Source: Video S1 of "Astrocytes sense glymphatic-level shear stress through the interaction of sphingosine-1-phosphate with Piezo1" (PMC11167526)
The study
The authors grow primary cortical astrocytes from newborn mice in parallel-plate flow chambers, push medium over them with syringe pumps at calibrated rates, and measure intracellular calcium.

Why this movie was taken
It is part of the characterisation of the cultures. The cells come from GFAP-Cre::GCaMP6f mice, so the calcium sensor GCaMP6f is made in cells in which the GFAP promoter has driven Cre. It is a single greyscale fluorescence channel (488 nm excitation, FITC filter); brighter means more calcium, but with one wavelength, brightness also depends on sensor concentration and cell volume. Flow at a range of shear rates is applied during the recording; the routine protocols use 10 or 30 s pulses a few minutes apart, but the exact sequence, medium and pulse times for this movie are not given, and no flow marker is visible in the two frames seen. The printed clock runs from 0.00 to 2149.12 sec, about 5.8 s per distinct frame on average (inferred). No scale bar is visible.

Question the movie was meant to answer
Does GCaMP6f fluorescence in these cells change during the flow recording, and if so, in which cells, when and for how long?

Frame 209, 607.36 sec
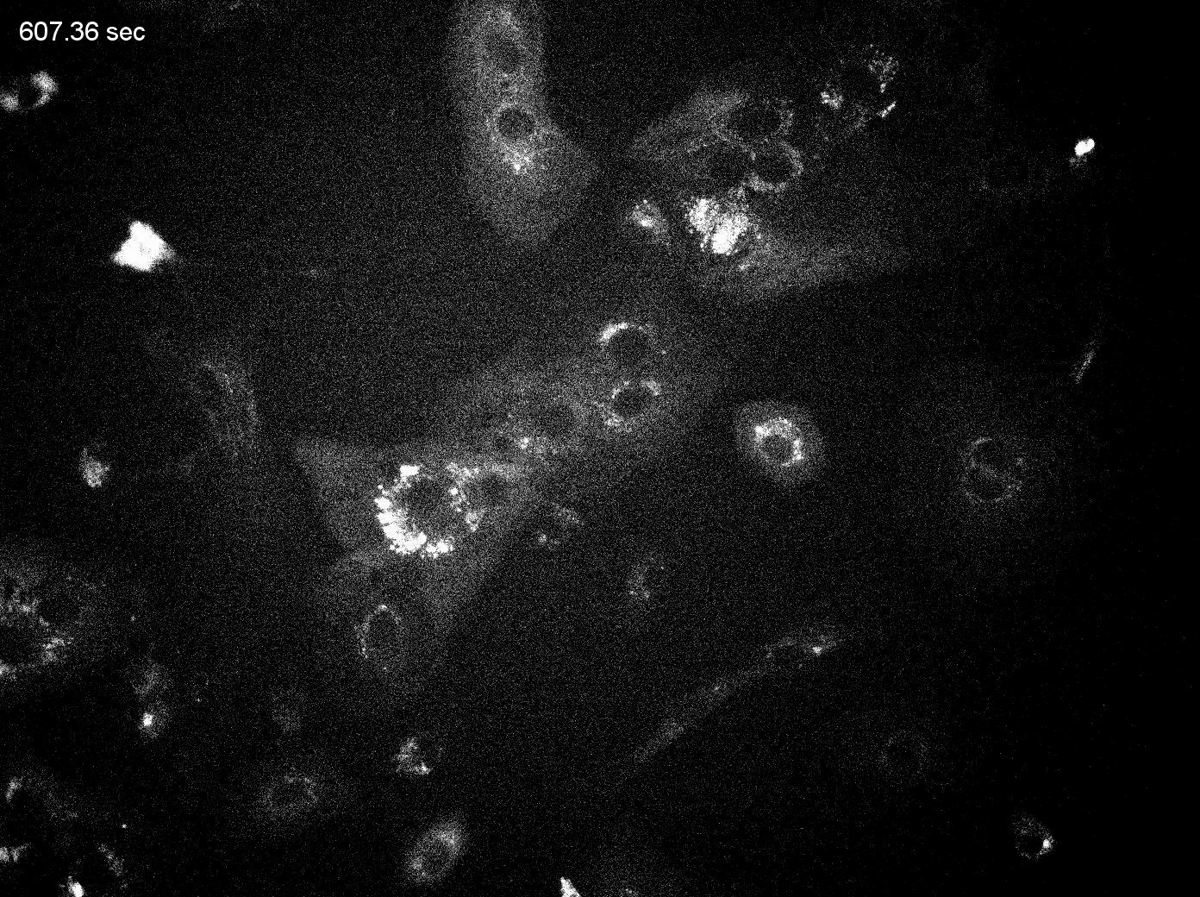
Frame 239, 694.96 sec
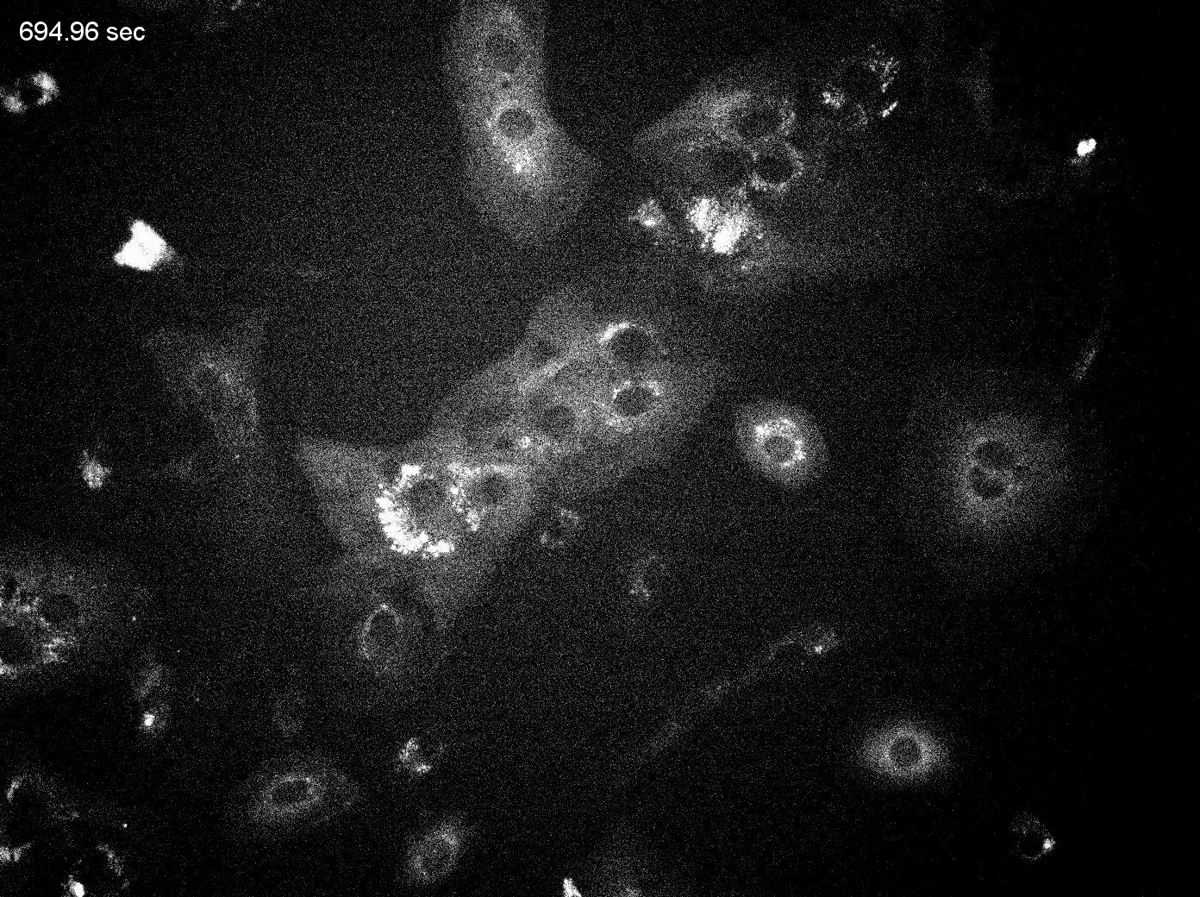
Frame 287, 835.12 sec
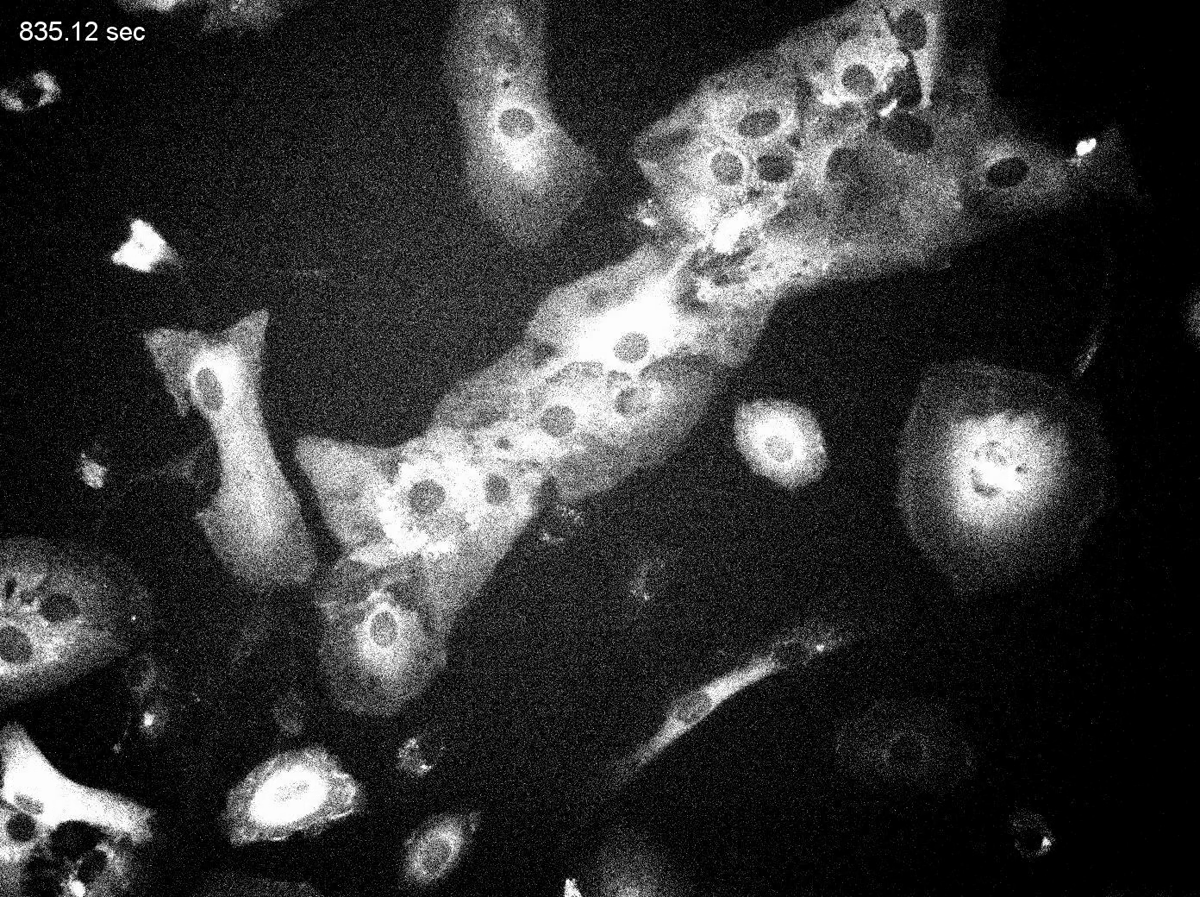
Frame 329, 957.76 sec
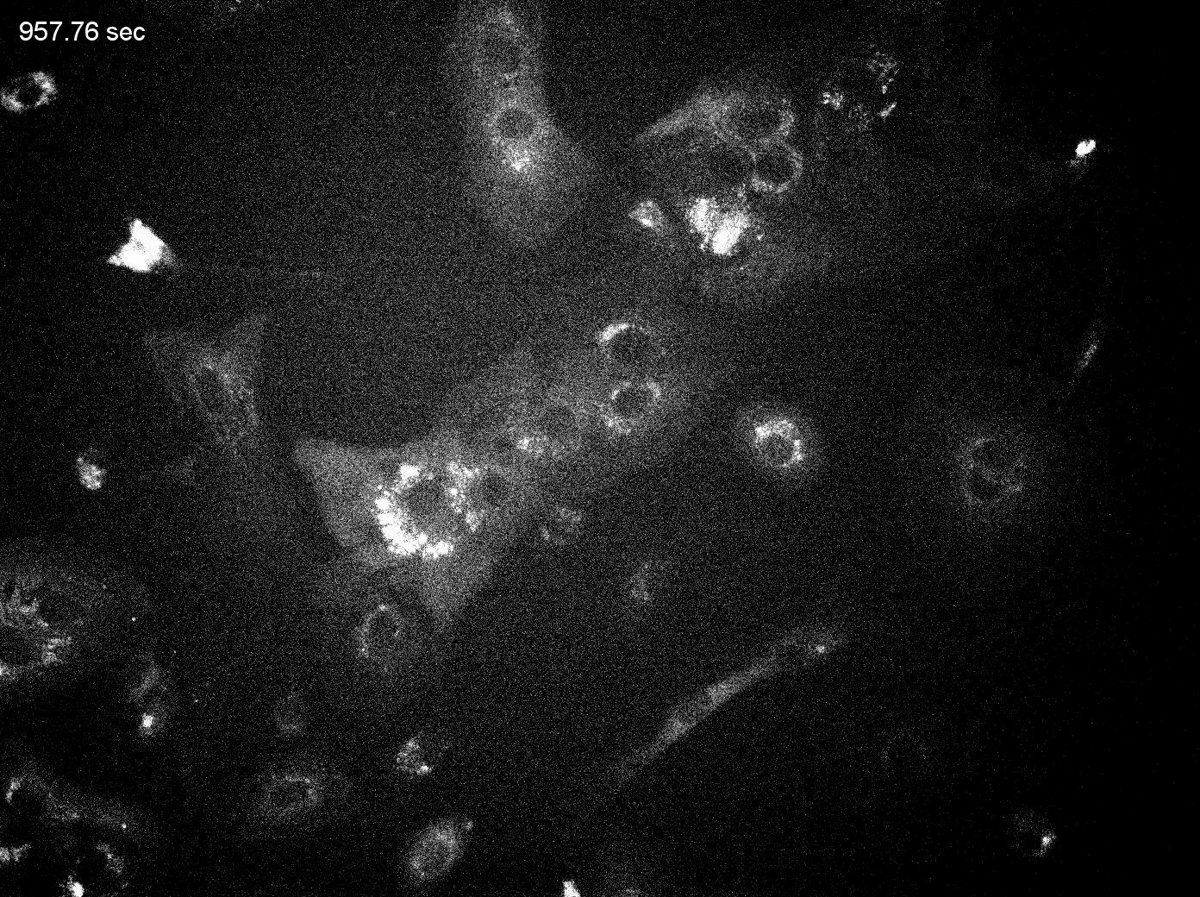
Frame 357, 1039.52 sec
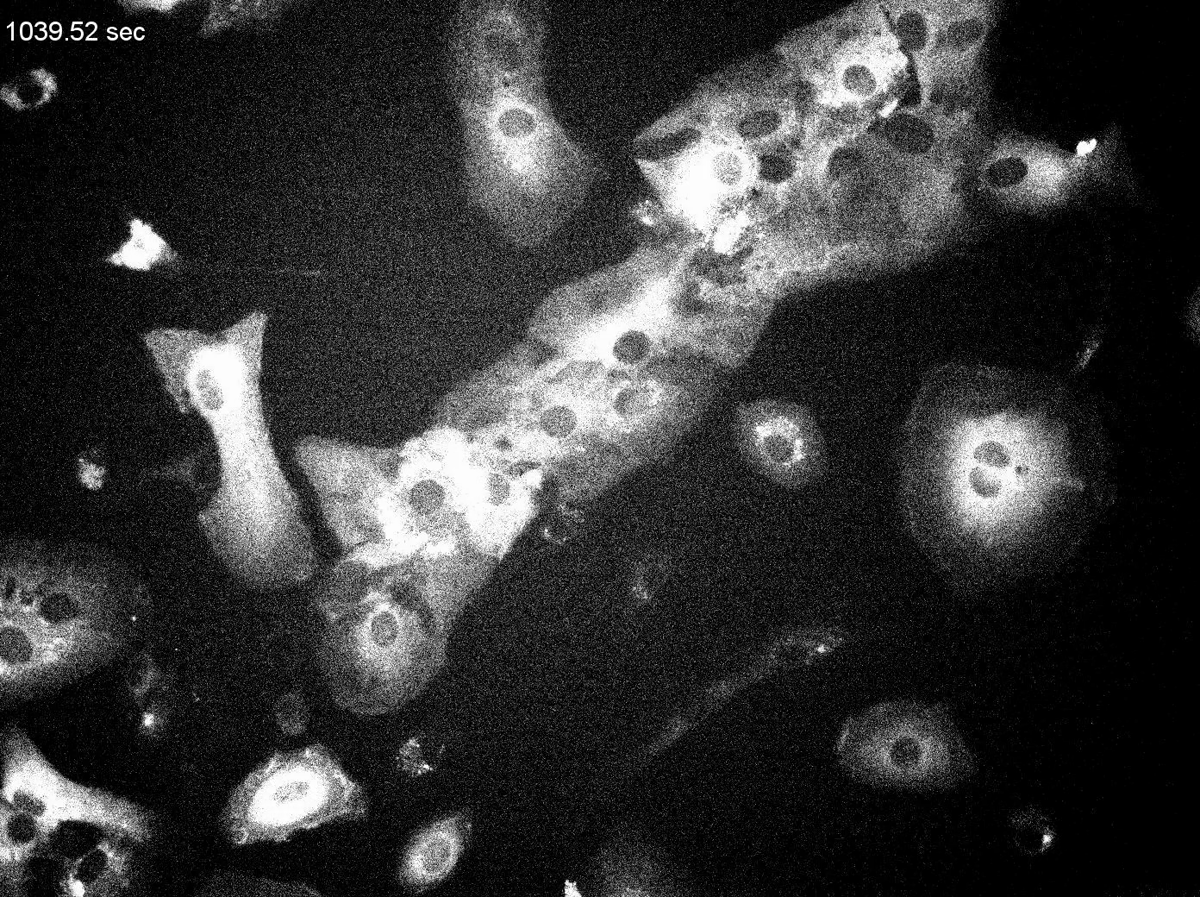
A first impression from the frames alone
Small stellate bodies fire sharp, delayed trains after most shared rises. Seen: the kymograph shows narrow flashes confined to the middle of the polygonal cell after rises 1, 3, 4, 5, 6 and 8, some already riding on the decay. They have near-constant width and widening gaps after rise 5, and none follow rises 2 and 7. A star-shaped body at lower left becomes saturated at 858 s and is bright again near 1875 s. Established: small process-bearing glia often sit on top of astrocyte layers, and GFAP-driven Cre can recombine in progenitors whose progeny are not astrocytes. Inference: these may be a second sensor-bearing cell type, such as oligodendrocyte-lineage cells, responding to something the astrocytes release. Confined perinuclear ER release is the alternative. The missing train after the strong second rise argues against a simple dose of fading IP3.

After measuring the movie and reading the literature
Small spiky cells flash separately after flow pulses
In one astrocyte culture pulsed with flow, three small spiky bodies give very brief calcium flashes after most pulses, and one of them, lying over a large astrocyte, goes on flashing alone for up to about two and a half minutes; what sets the flashes off and what kind of cells these are is not known.

What could not be tested comes first: there is no marker staining, confocal section, drug block, flow marker or second movie. Cell type and cause stay open.

The recording shows mouse astrocytes brightening together eight times; Figure S1F gives the shear order as 5.8, 5.8, 2.9, 1.5, 0.7, 0.4, 0.2 and 5.8 dyn/cm2. The first reader noticed small star-shaped bodies flashing on another schedule. The bodies are real, but the headline needs narrowing. Three such bodies flash briefly after most rises; only one of the three, A, fires delayed trains.

A lies over the two nuclei of a polygonal astrocyte. It jumps from background to near saturation and back in single frames, for example 35, 245, 34. It made 22 flashes, none in the 414 s before flow, the latest 146 s after a rise. Its spiky outline recurs in 11 of 11 measured flashes. The flash ends at a sharp edge in 6 of 6 flashes tested, whereas the astrocyte's own rises fade gradually; the astrocyte's cytoplasm stays flat in 9 of 9. This favours a separate cell, about 85%. Two results go the other way: I could not show that A has its own closed nucleus, and the flash dims over both astrocyte nuclei, as release inside the astrocyte would.

B stands clear of the sheet with its own nucleus, so it is more safely a separate cell. B and C flash 6-47 s after six of eight rises and then stop. None of the three flashes after the 0.2 dyn/cm2 rise. Saturation hides A's early part of rise 2.

Brief flashing is not special to spiky cells: 8 of 20 regions show at least eight one-frame peaks, and five of these were not classed as spiky. Sampling every 5.84 s cannot give true widths or rates.

An astrocyte-released messenger is one inference; direct shear on the small cells is about as likely. The nearest paper I opened describes astrocyte waves with ATP release and cites microglial responses to them. What is left as new is one flow-locked, long train in one small cell.

The passages I read and Figures S1, S3, 1 and 5 do not report these cells. They plot averages, and the enlarged traces in Figure S1 cover the two rises without a late train from A. Since the movie is used to argue that virtually all cells are astrocytes, staining the spiky ones would be useful.

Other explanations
1) Perinuclear ER release inside the polygonal cell, for A: about 12%. For: lies at the nuclei, dims over both nuclei in 9 of 9 flashes, no closed nucleus of its own. Against: sharp edge in 6 of 6, no cytoplasmic spread in 9 of 9, fixed spikes. It cannot explain free-standing B.
2) Artefact (debris, flicker, splicing): under 2%. Fixed footprint for 24 minutes, drift 1 px or less, no duplicates, bodies mostly flash in different frames.
3) Direct shear response of the small cells, no astrocyte messenger: about 40%. For: the cells feel the flow; A flashes 6 s after rises 4 and 6; 5 of the 8 often-flashing regions were not classed as spiky. Against: B starts at 23-47 s; A flashes as late as 146 s, although a shear-started oscillator would do this.
4) Flow stopping at about 30 s: about 15%. B's 23-47 s fits; no flow marker.
5) Ordinary heterogeneity among astrocytes: not excluded as cell type, since non-spiky cells also make one-frame peaks.

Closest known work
NEAREST OPENED: PMC5640625. Mechanically evoked astrocyte calcium waves, with extracellular ATP reaching distant cells; it cites reports (Schipke 2002; Verderio and Matteoli 2001, not opened) that microglia answer astrocyte waves. Same: a second cell reacts after mechanically driven astrocytes. Left as new: repeated flow-locked spikes lasting up to 146 s in one small cell over a sheared astrocyte.

PMC11167526 (opened, source): same movie, reports transient rises only.
PMC13318057 (opened): model of OPCs with ATP-evoked spiking; no astrocytes, no shear.
PMC9868579 (opened): microglial ATP waveforms including oscillations; simulation, no shear.
PMC11382002 (opened): most hGFAP-EGFP cells in optic nerve are NG2 glia; different line and tissue, nothing on the 73.12 Cre line.
PMC4427179 (opened): compares hGFAP-Cre and mGFAP-Cre (77.6); no answer for this line in the passages read.
PMC5553643 and PMC4861979: search summaries only.

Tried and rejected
- Closed nucleus in A: segmentation found none and the sector test found at most 4 of 8 sides brighter in 18 of 18 frames. My earlier claim of a shown separate nucleus in A is withdrawn.
- 'A lies bright across an astrocyte nucleus': narrowed, since the flash dims over both nuclei.
- 'Only spiky bodies flash': rejected, 5 of 8 often-flashing regions were not classed as spiky.
- 'Delayed trains in the spiky bodies': narrowed to A, 1 of 3.
- Edge test on B failed technically (seed outside the mask), so it gives no evidence for B.
- A and B flashing together: some shared frames (291, 439), most not.
- Simple shear dose: A has no late train after the second 5.8 pulse, up to six flashes at 0.7; B and C are silent at 0.4 and 0.2.
- First whole-field search printed too much and was cut off; repeated in checks.

